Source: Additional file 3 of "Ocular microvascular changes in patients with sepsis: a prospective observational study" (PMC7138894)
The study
The authors image the small blood vessels of the eye in intensive care patients with sepsis or septic shock at baseline, 6 h and 24 h. They compare conjunctival vessels with those of healthy volunteers, and compare survivors with non-survivors.

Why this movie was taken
It is an example recording of the conjunctiva on the nasal side of the eye in one patient with septic shock. It was made with a handheld Cytocam incident dark field (IDF) video microscope. No dye is used: green light (530 nm) is absorbed by haemoglobin, so red blood cells look black or grey on a pale background. Vessel walls are not visible, so a vessel shows only where it holds red cells. The study counts vessels under 20 µm wide as small. Eye, body and hand movements can shift the view. Single grey-scale panel; the original video was 2208 x 1648 pixels, this copy is smaller. Frame interval, scale, time point and patient outcome are not given.

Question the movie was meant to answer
How do red blood cells fill and move through the small conjunctival vessels of this patient?

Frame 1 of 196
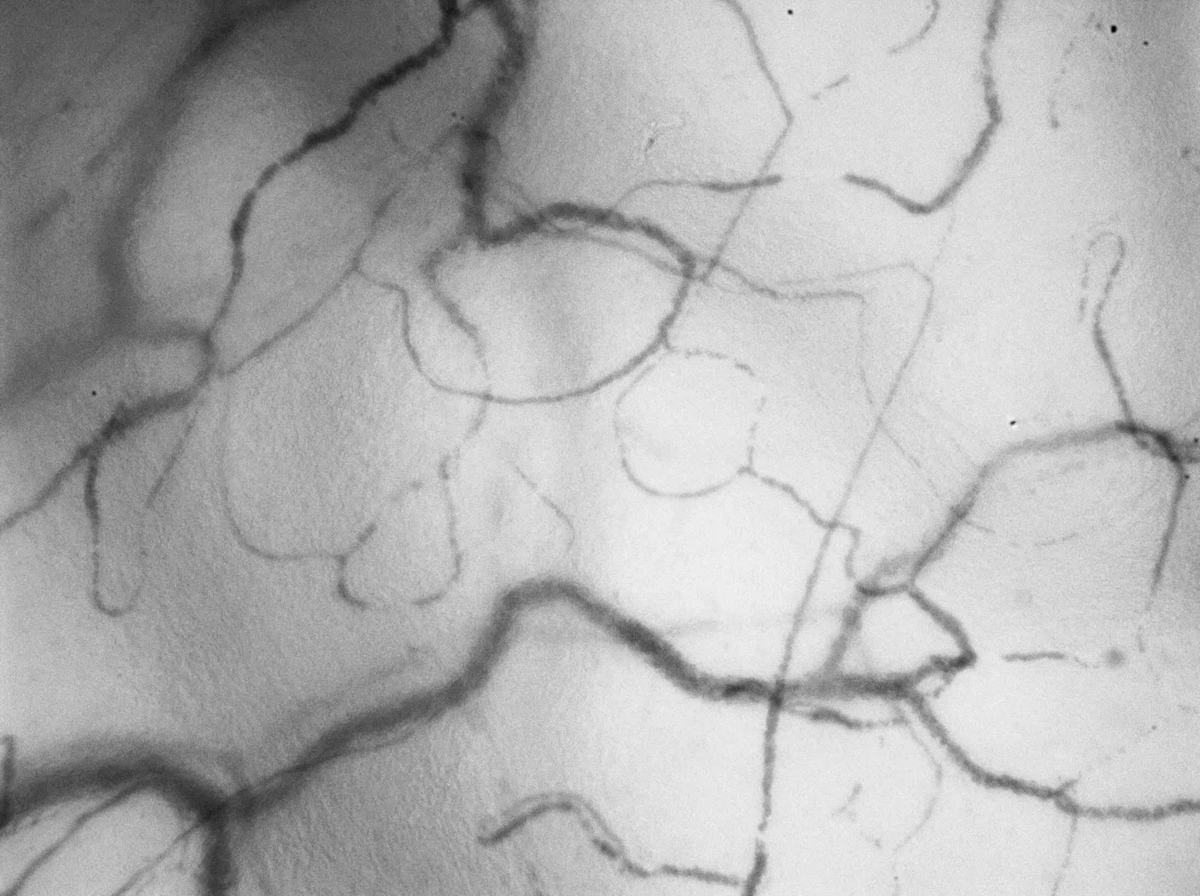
The conjunctiva carries a thin network in which arterioles feed capillaries, and these drain into converging venules, over deeper, out-of-focus vessels that are probably episcleral. Normally, red cells keep moving through most capillaries, often in single file with short plasma gaps, so oxygen is delivered evenly. Work in other septic tissues links shock to endothelial injury, glycocalyx loss, stiffer red cells and adherent leukocytes, which leave some capillaries stalled or empty beside others that still flow. This recording asks whether that happens here.

At this moment red cells are unevenly distributed. The wide trunks, probably mostly venules, hold dense, continuous columns, while many fine branches carry thin or broken ones. In the close-up, a slender loop above the large trunk contains separate runs of red cells divided by clear stretches, and a neighbouring fine branch fades out. Near the top, two dark columns end abruptly facing each other, probably either side of a long plasma-filled gap in one vessel. Other small loops remain thinly but continuously filled.

Such gaps could be plasma passing between red cells, stalled columns, or vessel leaving the focal plane. A single frame gives neither speed nor direction; whether the gaps travel will separate these possibilities.

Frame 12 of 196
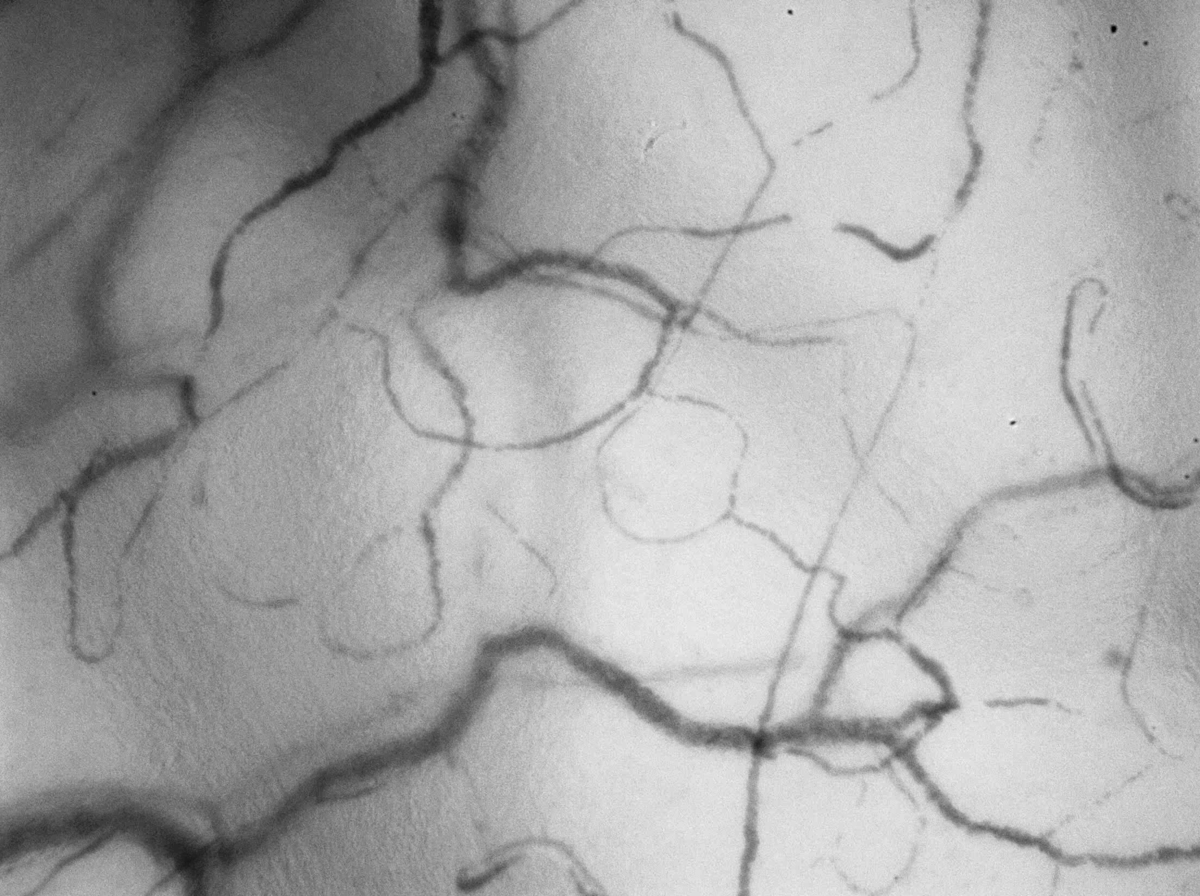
Red cells are moving through many fine vessels in separate trains, so at least some gaps are plasma in transit. In the upper branch with two facing columns, the clear stretch travels ahead of an advancing train and enters the bend. A second gap opens behind that train, so the similar-looking break now is a new one.

One branch behaves differently. At the upper junction, where three fine vessels meet, the right branch holds isolated runs that keep the same place and spacing from frame 1, while cells in the left branch move. Its red cells have stopped, so some of these interruptions are standing columns.

Supply is uneven elsewhere. The long, thin capillary arc beside the lower loops, almost continuous before, holds only a short run, while neighbouring loops stay visible, so emptying is more likely than lost focus. The ring keeps a beaded file whose breaks shift, and one limb of the far hairpin carries a longer column. The wide trunks stay filled.

Uneven splitting of red cells at upstream branches probably produces the trains; sepsis may exaggerate it, but that isn't shown here.

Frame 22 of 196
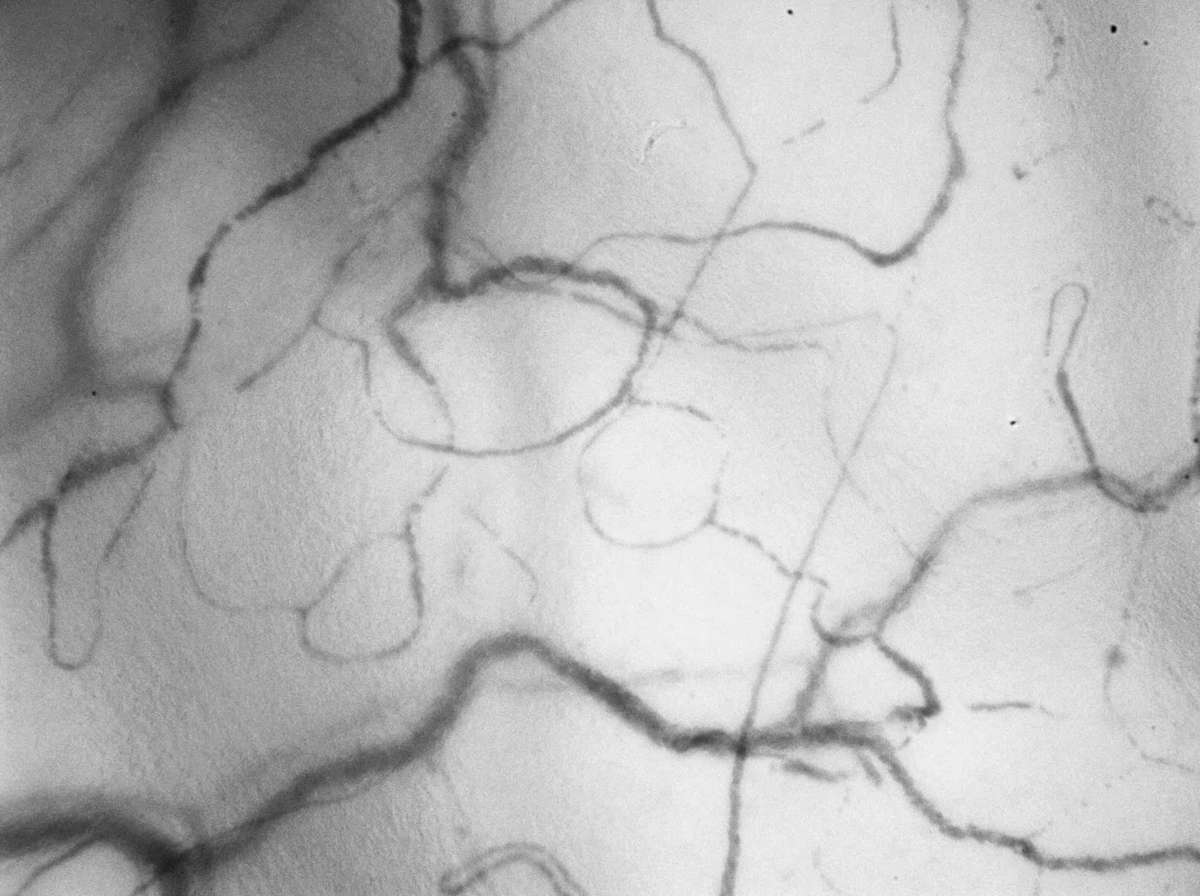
Plasma gaps pass through most of these vessels and red cells return behind them, so interruptions here are mainly intermittent flow. In the upper branch, the second gap moves around the bend and up the ascending limb while the following column closes in behind it, leaving the branch continuously filled. The long capillary arc also refills: its short run appears to move on into the adjoining lower loop, and a thin new file then occupies the arc.

The right branch of the upper junction is the exception. Its isolated runs still sit where they were at frame 1 and shift only slightly at the end, beside a left branch that keeps flowing. A local stop in that branch explains this better than a general fall in pressure.

Filling shifts between connected paths. As the arc and loop fill, the other vessel reaching that loop breaks into short runs, and a new gap opens in one side of the ring. The hairpin gains and loses columns within a few frames, and a wider limb beside the large trunk becomes ragged at its sharp corner.

Changing red-cell partition at branch points probably explains the moving gaps; upstream plugging by leukocytes or aggregates is possible, but not visible.

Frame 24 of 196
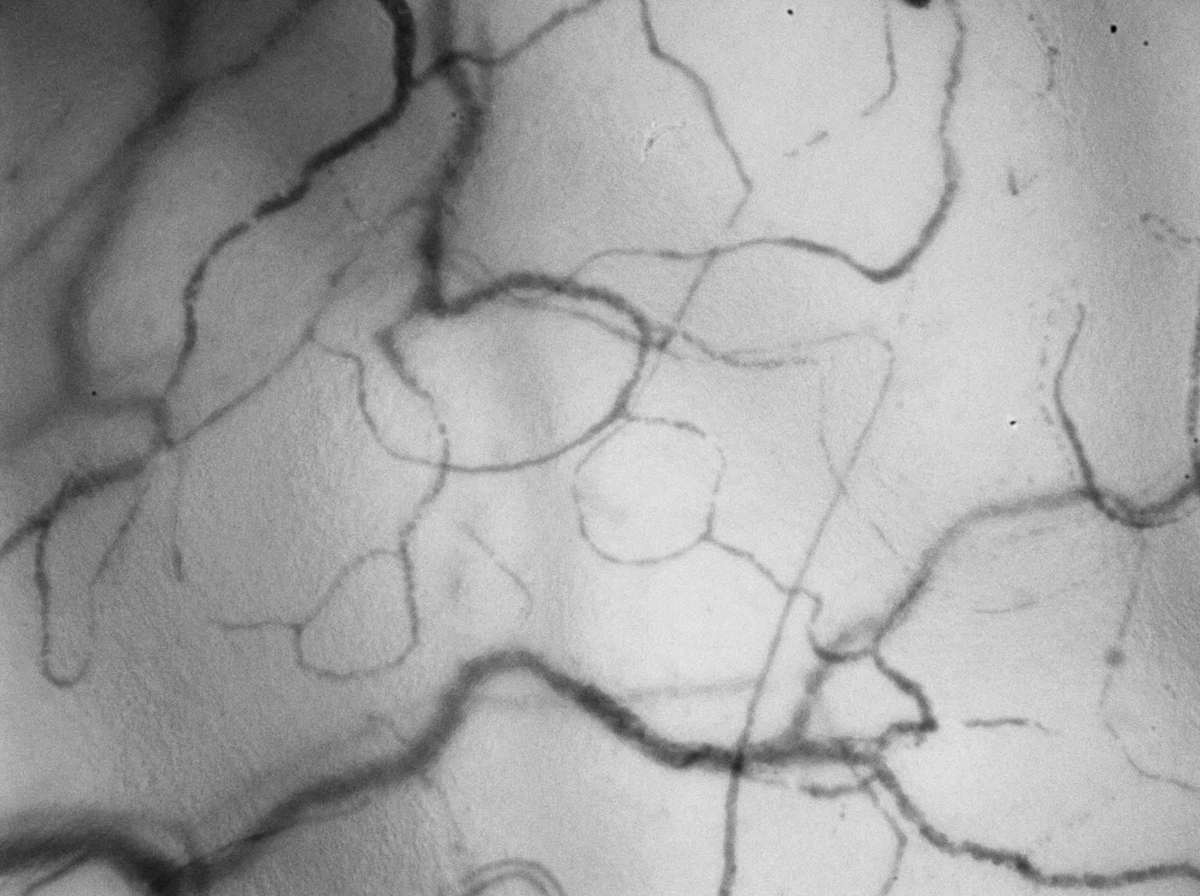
Red cells now advance visibly from frame to frame, which gives flow direction in several vessels. In the long capillary arc, the tail of the file retreats toward the lower loop, leaving a clear stretch, and a new short train enters from the far end. The arc therefore feeds the loop. The vessel above the loop, broken into runs before, rejoins into a nearly continuous column; the loop probably drains upward through it.

The stopped runs in the right branch of the upper junction begin to slide, moving away from the junction. That branch was therefore open but standing still, and it is now restarting. Just below the junction, a plasma gap interrupts the oblique vessel that reaches it.

Elsewhere, a column that stopped midway along a slender side vessel extends to its junction with the left-hand trunk. Below the large trunk, red cells fill a largely invisible branch around its sharp bend, so this vessel was open but plasma-filled. The hairpin's crest empties.

Opposite changes in separate vessels favour local control of flow and red-cell partition over one shared fall in driving pressure. The ring stays thin and beaded.

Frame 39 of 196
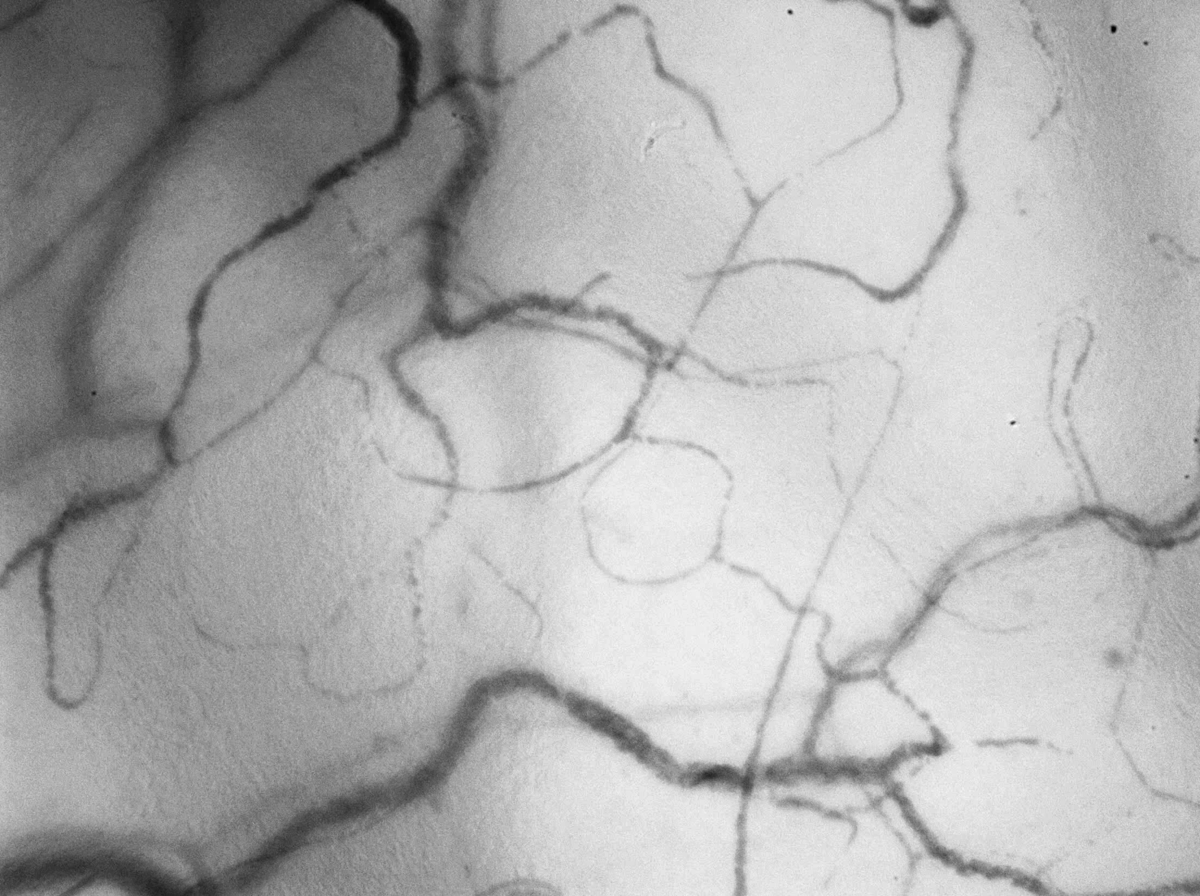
The stopped branch restarts and shows how the upper junction works. Red cells climb the oblique vessel, reach the junction and divide: some enter the left branch, while others push up the right branch, driving the old isolated runs and the plasma around them away until it is continuous. The oblique vessel is therefore the supply, and both upper branches carry blood away.

Red cells also cross the lower capillary path. The short train from the arc enters the lower loop, fills its limbs, then gives way to sparse cells. Nearby vessels stay sharp, so dilution explains the fading better than lost focus.

The central arcade pauses. From about frame 31 to 37 the tail of its lower column stays at one place and the mouth of its side branch holds no red cells; then fresh cells enter and push a plasma gap ahead of them. A column's tail recedes along the arcade's left limb, and the hairpin's dense column thins. The ring slows near the end.

Brief, local stops therefore occur beside flowing branches. A temporary plug or closure could cause them, while uneven partition explains the trains.

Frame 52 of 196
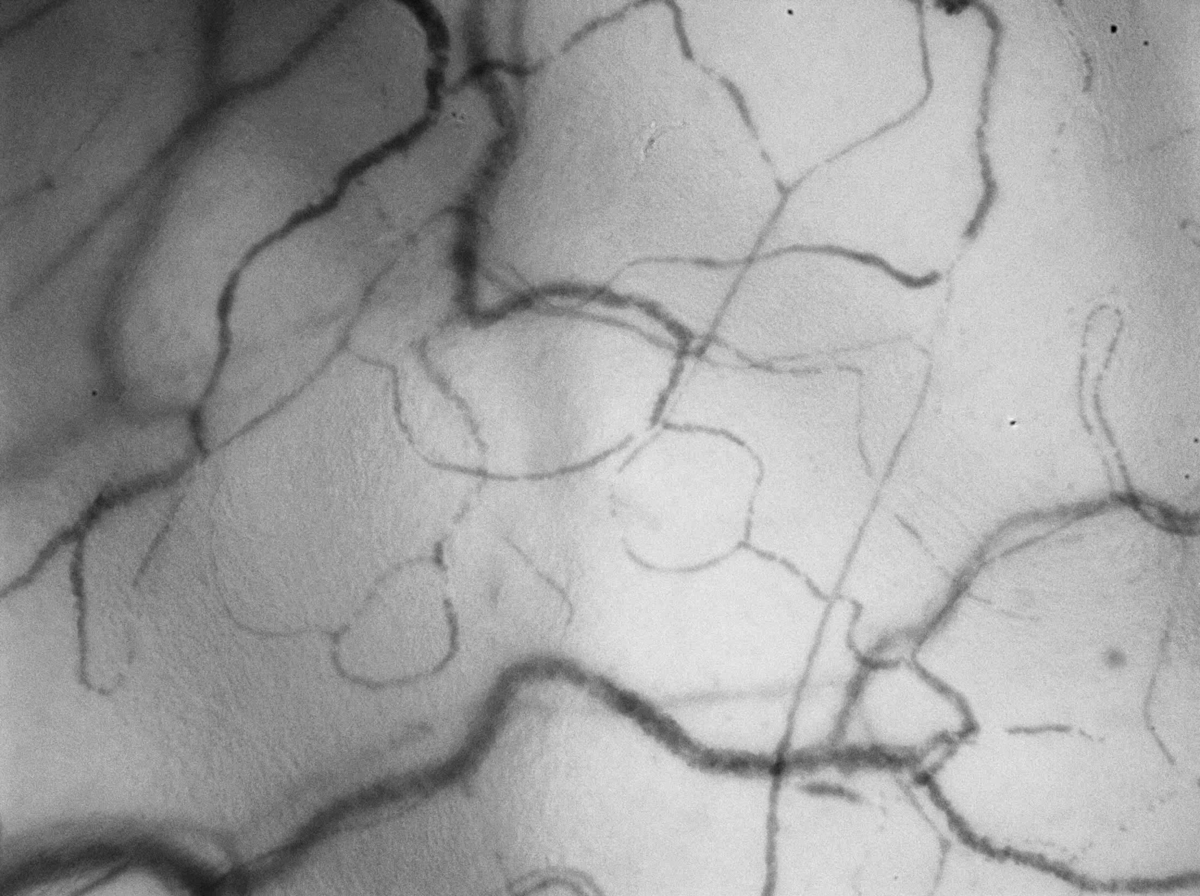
Red cells keep advancing along these routes, though the ring slows sharply. Its beads fall to roughly a quarter of their earlier pace on the right side, and the left side and outgoing branch slow with it, so one connected route is losing drive while the upper branch flows on.

A single plasma gap can be followed along the upper branch. It starts in the slender left part, travels rightward to the bend and enters the ascending limb, with the next column close behind. The gap shortens to about half and the columns thicken, probably because the same plasma volume occupies less length as the vessel widens.

A second gap crosses the bottom of the central arcade toward the central junction while the curved side branch behind it refills, so this path feeds toward that junction. The arcade's left limb thins meanwhile.

Another dense train runs along the capillary arc into the lower loop. Both sides then fill and meet at the top, strengthening upward drainage.

A separate gap empties the ring's left side while its right side stays beaded. Flow and red-cell supply are both uneven here; whether sepsis causes this remains unresolved.

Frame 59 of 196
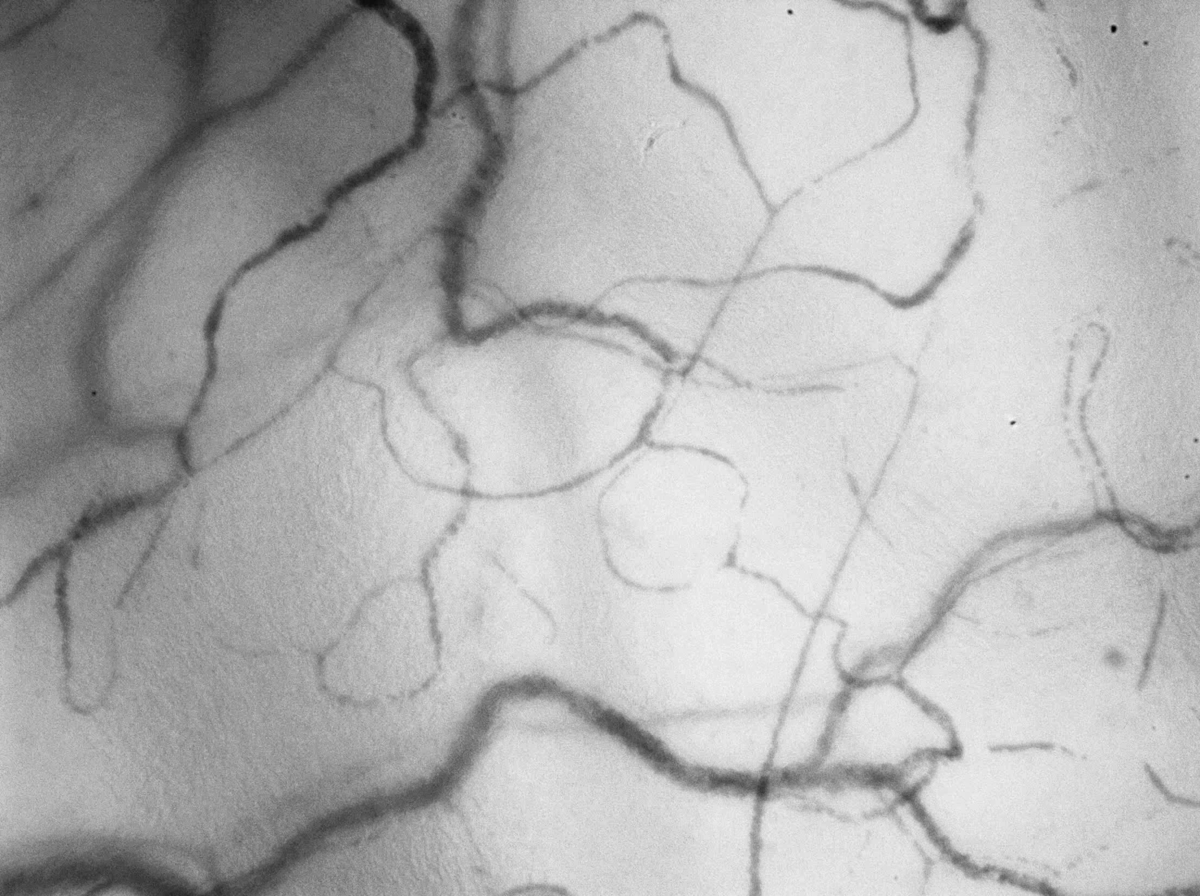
The ring works as a bypass: its two sides carry blood in opposite directions relative to the central junction. Red cells enter the left side through a thin vessel that runs beside the arcade's right limb and passes the junction. They run down and round the bottom, pushing a plasma gap ahead toward the lower exit. On the right side the beads climb from the exit over the shoulder and join the arcade at the central junction. The exit therefore probably divides the left-side supply between the outgoing branch and this upward return. The emptied left side was open, and the ring regains speed as it refills.

The gap that crossed the arcade's bottom passes the junction and climbs the arcade's right limb, so this limb drains upward toward the trunk.

In the upper branch, the gap leaves the bend and climbs the ascending limb, with a dense column following. The capillary arc's tail again retreats into the lower loop, while the vessel above becomes more continuous. Below the large trunk, a short run moves on, leaving a thinner file.

These paths flow at the moment, but with unequal red-cell supply.

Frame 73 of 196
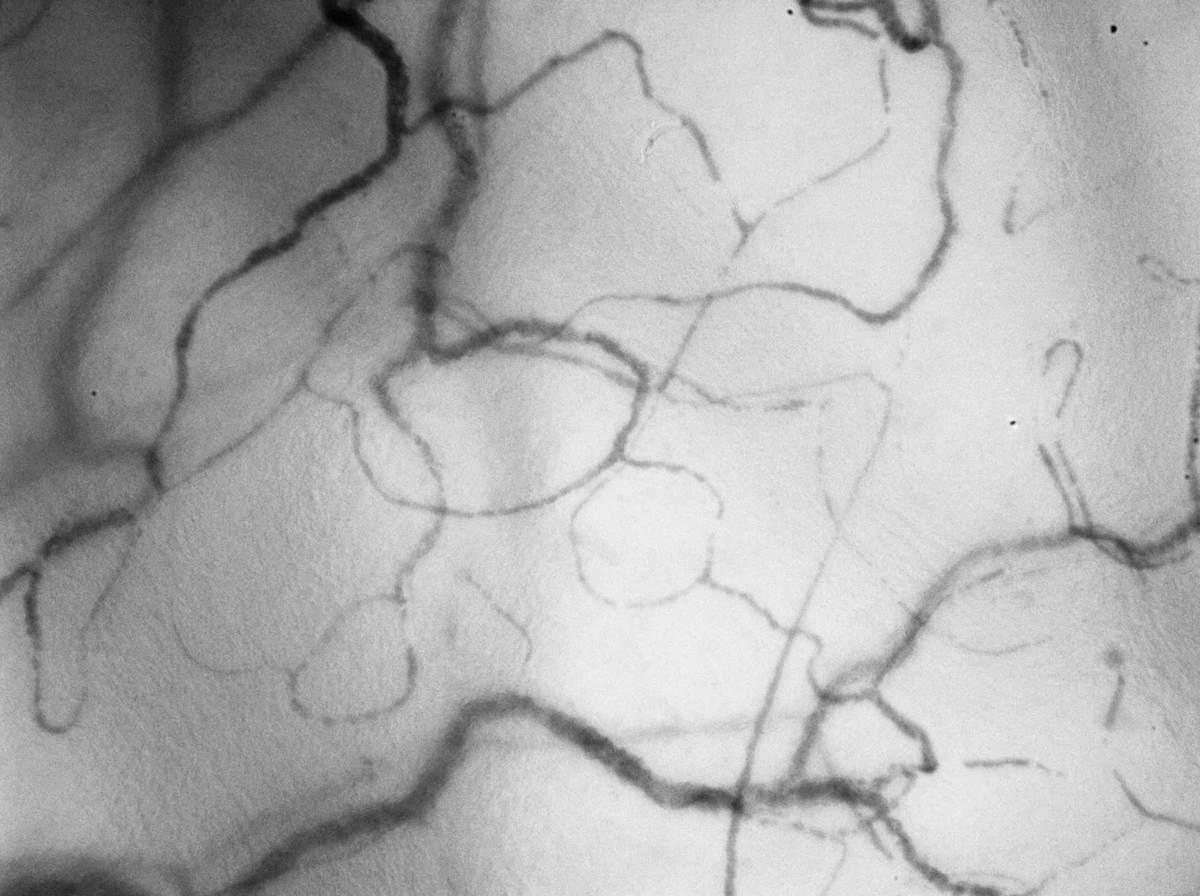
Red cells leaving the lower loop now reach the wider vessels above, completing a traceable route. The dense column in the vessel above the loop climbs the central arcade's left limb, fills its thin corner and meets the trunk. Thinner beads follow below, while the capillary arc upstream receives a short new run and then becomes a nearly continuous fine file. Each train probably carries the partition set when it entered the arc.

In the ring, the left-side gap reaches the lower exit and divides: plasma appears in the outgoing branch and climbs the right side toward the central junction. This supports the bypass, with the exit as a diverging point rather than a place where two supplies meet.

The ascending limb becomes continuous as its gap clears. New gaps leave the upper junction in both branches, one travelling toward the upper trunk and one toward the coils, so both again receive blood from the oblique vessel. The hairpin's crest empties and partly refills.

The gaps in these routes are moving, so most interruptions now are diluted flow rather than standing columns.

